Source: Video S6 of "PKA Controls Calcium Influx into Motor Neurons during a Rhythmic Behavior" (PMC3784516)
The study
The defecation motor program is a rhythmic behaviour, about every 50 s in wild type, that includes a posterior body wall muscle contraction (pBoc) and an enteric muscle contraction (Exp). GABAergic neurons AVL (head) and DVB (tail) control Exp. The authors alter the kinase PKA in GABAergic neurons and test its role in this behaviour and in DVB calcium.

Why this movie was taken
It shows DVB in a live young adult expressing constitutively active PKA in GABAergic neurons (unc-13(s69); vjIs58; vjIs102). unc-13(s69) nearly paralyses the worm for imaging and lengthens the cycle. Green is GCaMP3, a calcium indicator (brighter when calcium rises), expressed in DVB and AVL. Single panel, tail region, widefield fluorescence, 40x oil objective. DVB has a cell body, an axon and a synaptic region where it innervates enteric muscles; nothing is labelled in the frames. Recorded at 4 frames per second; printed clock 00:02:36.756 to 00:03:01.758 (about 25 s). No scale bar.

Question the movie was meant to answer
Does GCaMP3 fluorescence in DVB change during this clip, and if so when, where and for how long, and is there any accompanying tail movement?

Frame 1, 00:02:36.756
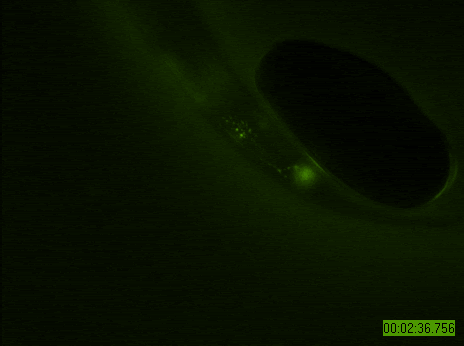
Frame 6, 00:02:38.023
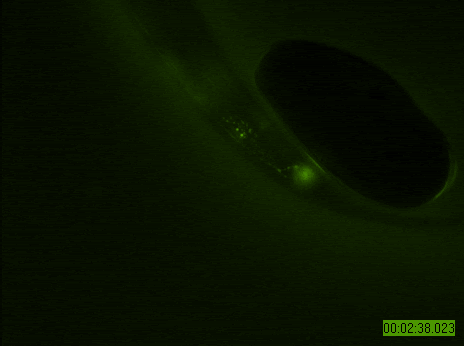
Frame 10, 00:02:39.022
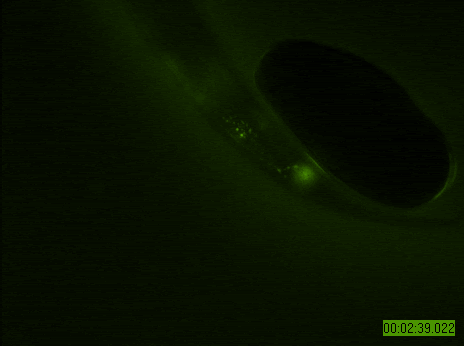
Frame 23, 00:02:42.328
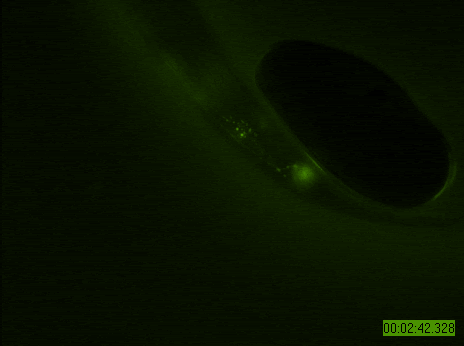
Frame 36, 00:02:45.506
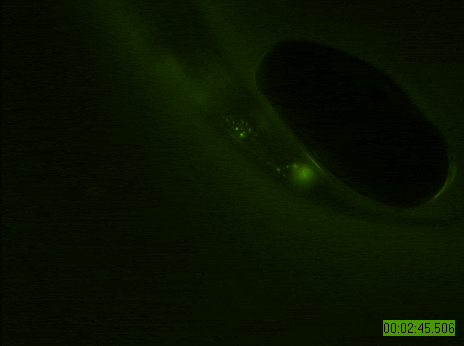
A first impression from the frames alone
DVB fires although no pBoc is visible in the preceding 10 s. The tail stays in place apart from a very small drift from the opening to the calcium rise. Companion clips in this unc-13 background place the DVB spike 6 to 8 s after pBoc, so a normal gut cue should have been preceded by visible movement. This suggests that active PKA lets DVB fire without the gut step of the cycle. A gut signal without body wall contraction, or an unusually long delay, is not excluded.

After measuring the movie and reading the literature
Active PKA makes tail neuron fire between cycles
In one worm whose PKA enzyme is stuck on in certain neurons, the tail neuron DVB shows a large calcium spike although the tail made no contraction in the 10 seconds before it, which is the between-cycle firing the source paper made this movie to show.

The tests that would decide whether the gut was silent, gut and AVL calcium, cannot be run on this clip. What follows concerns one event.

In C. elegans a gut calcium wave times defecation: the rear body wall contracts (pBoc), then DVB fires and the enteric muscles contract (Exp). The first reader noted that in this worm, with PKA locked on in GABAergic neurons, DVB fires although no pBoc is visible.

Seen: that is correct. Fluorescence is flat for 40 frames, rises in the neurite at frame 41 and the soma at 42, and stays above half-maximum for about 7 s, with the soma clipped at its peak. In the 10 s before, tail structures shift by under 1 px by registration and the soma by about 1.5 px by a coarser tracker, which finds pBocs of about 87 to 118 px in 4 of 4 clips that have one. In two of these, pBoc leads the spike by about 6 and 7.5 s. Of five other clips, one (S12, another background) also has a spike with no pBoc. In the same strain, S5 has pBoc, a spike and a real 45 px Exp-like jump; S6 has no such jump, only slow drift of about 2 px and a 0.8 px soma step at onset. One control is imperfect: in the PKA[DN] clip the soma brightens while the tail relaxes, perhaps by refocusing.

Untested: cause and mechanism. A silent gut event, AVL drive, or a pBoc more than 10 s earlier are not excluded, though the last is unlikely. That PKA is responsible rests on the paper's group comparison, 0 spikes per 250 s in wild type against 2.4.

The paper reports this as the purpose of the movie: its caption says ectopic spike in between cycles, and it counts 26 ectopic and 22 regular spikes in 24 cycles, with 6 of 26 giving an ectopic Exp. Figure 5A-B plots them against pBoc. It also partly ran the reader's proposed genetics, for Exp rather than DVB calcium: active PKA partly restores Exp in aex-2 and nlp-40 mutants, but most restored steps in aex-2 still follow pBoc, from which the authors infer a further, gut-linked permissive signal. Out-of-phase DVB firing is also known from inx-1 mutants, opened in PMC9120479.

Imaging gut, AVL and DVB together in PKA[CA] worms with and without nlp-40 or aex-2 would settle what remains. The finding is real and already the paper's own.

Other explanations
1) Sub-threshold gut calcium or NLP-40 release without body wall contraction (about 10-15%): not tested; the reporter is neuronal. For a gut contribution: most Exp steps of PKA[CA];aex-2 worms came a few seconds after pBoc. Against a strict need for the NLP-40/AEX-2 cue: PKA[CA] partly restores Exp in nlp-40 nulls, from about 0.03 to about 0.2-0.3 per cycle, and in aex-2 mutants to about 0.37, with one Exp before pBoc in the aex-2 ethogram. These are Exp, not DVB calcium between cycles. 2) Late response to a pBoc before the clip (about 3%): delay over 10 s against 6-7.5 s in n = 2 companions and about 4-5 s in plotted traces. 3) Focus or drift artefact (under 1%): rise in about 1 s with motion under 1 px; nearby puncta change by a few grey levels. 4) Wild-type-like spontaneous event (about 1%): 0 per 250 s in 10 animals. 5) AVL drives DVB through gap junctions (about 25% as a route, compatible with the main reading): AVL out of field; coupling reported in PMC9120479.

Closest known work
Nearest: PMC3784516 (source; opened, passages and figures): same event, strain and conclusion; nothing is left as new except my measured 10 s pBoc-free window, which Fig 5A-B already shows in kind. Next: PMC9120479 (opened, passages): out-of-phase DVB firing in inx-1 gap junction mutants, proposed to come from slowly diffusing NLP-40; same kind of event, different cause. The NLP-40 and INX-1 studies these papers cite were not found by search and not opened.

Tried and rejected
First tracker run crashed on S5, replaced. My earlier statement that the S5 tracker lost the soma near frame 48 is withdrawn: frames 46-51 show real motion. My earlier limit of 85 px for control pBocs holds only above the S5 pre-pBoc position. Precursor brightening in gut region or axon: none clear before onset (within about 2.3 SD), and a neuronal reporter could not show gut calcium. S4 as a clean negative: weakened by its soma brightening. S5 and S6 might be the same worm; not established. Gs/aex-2 search gave nothing relevant.

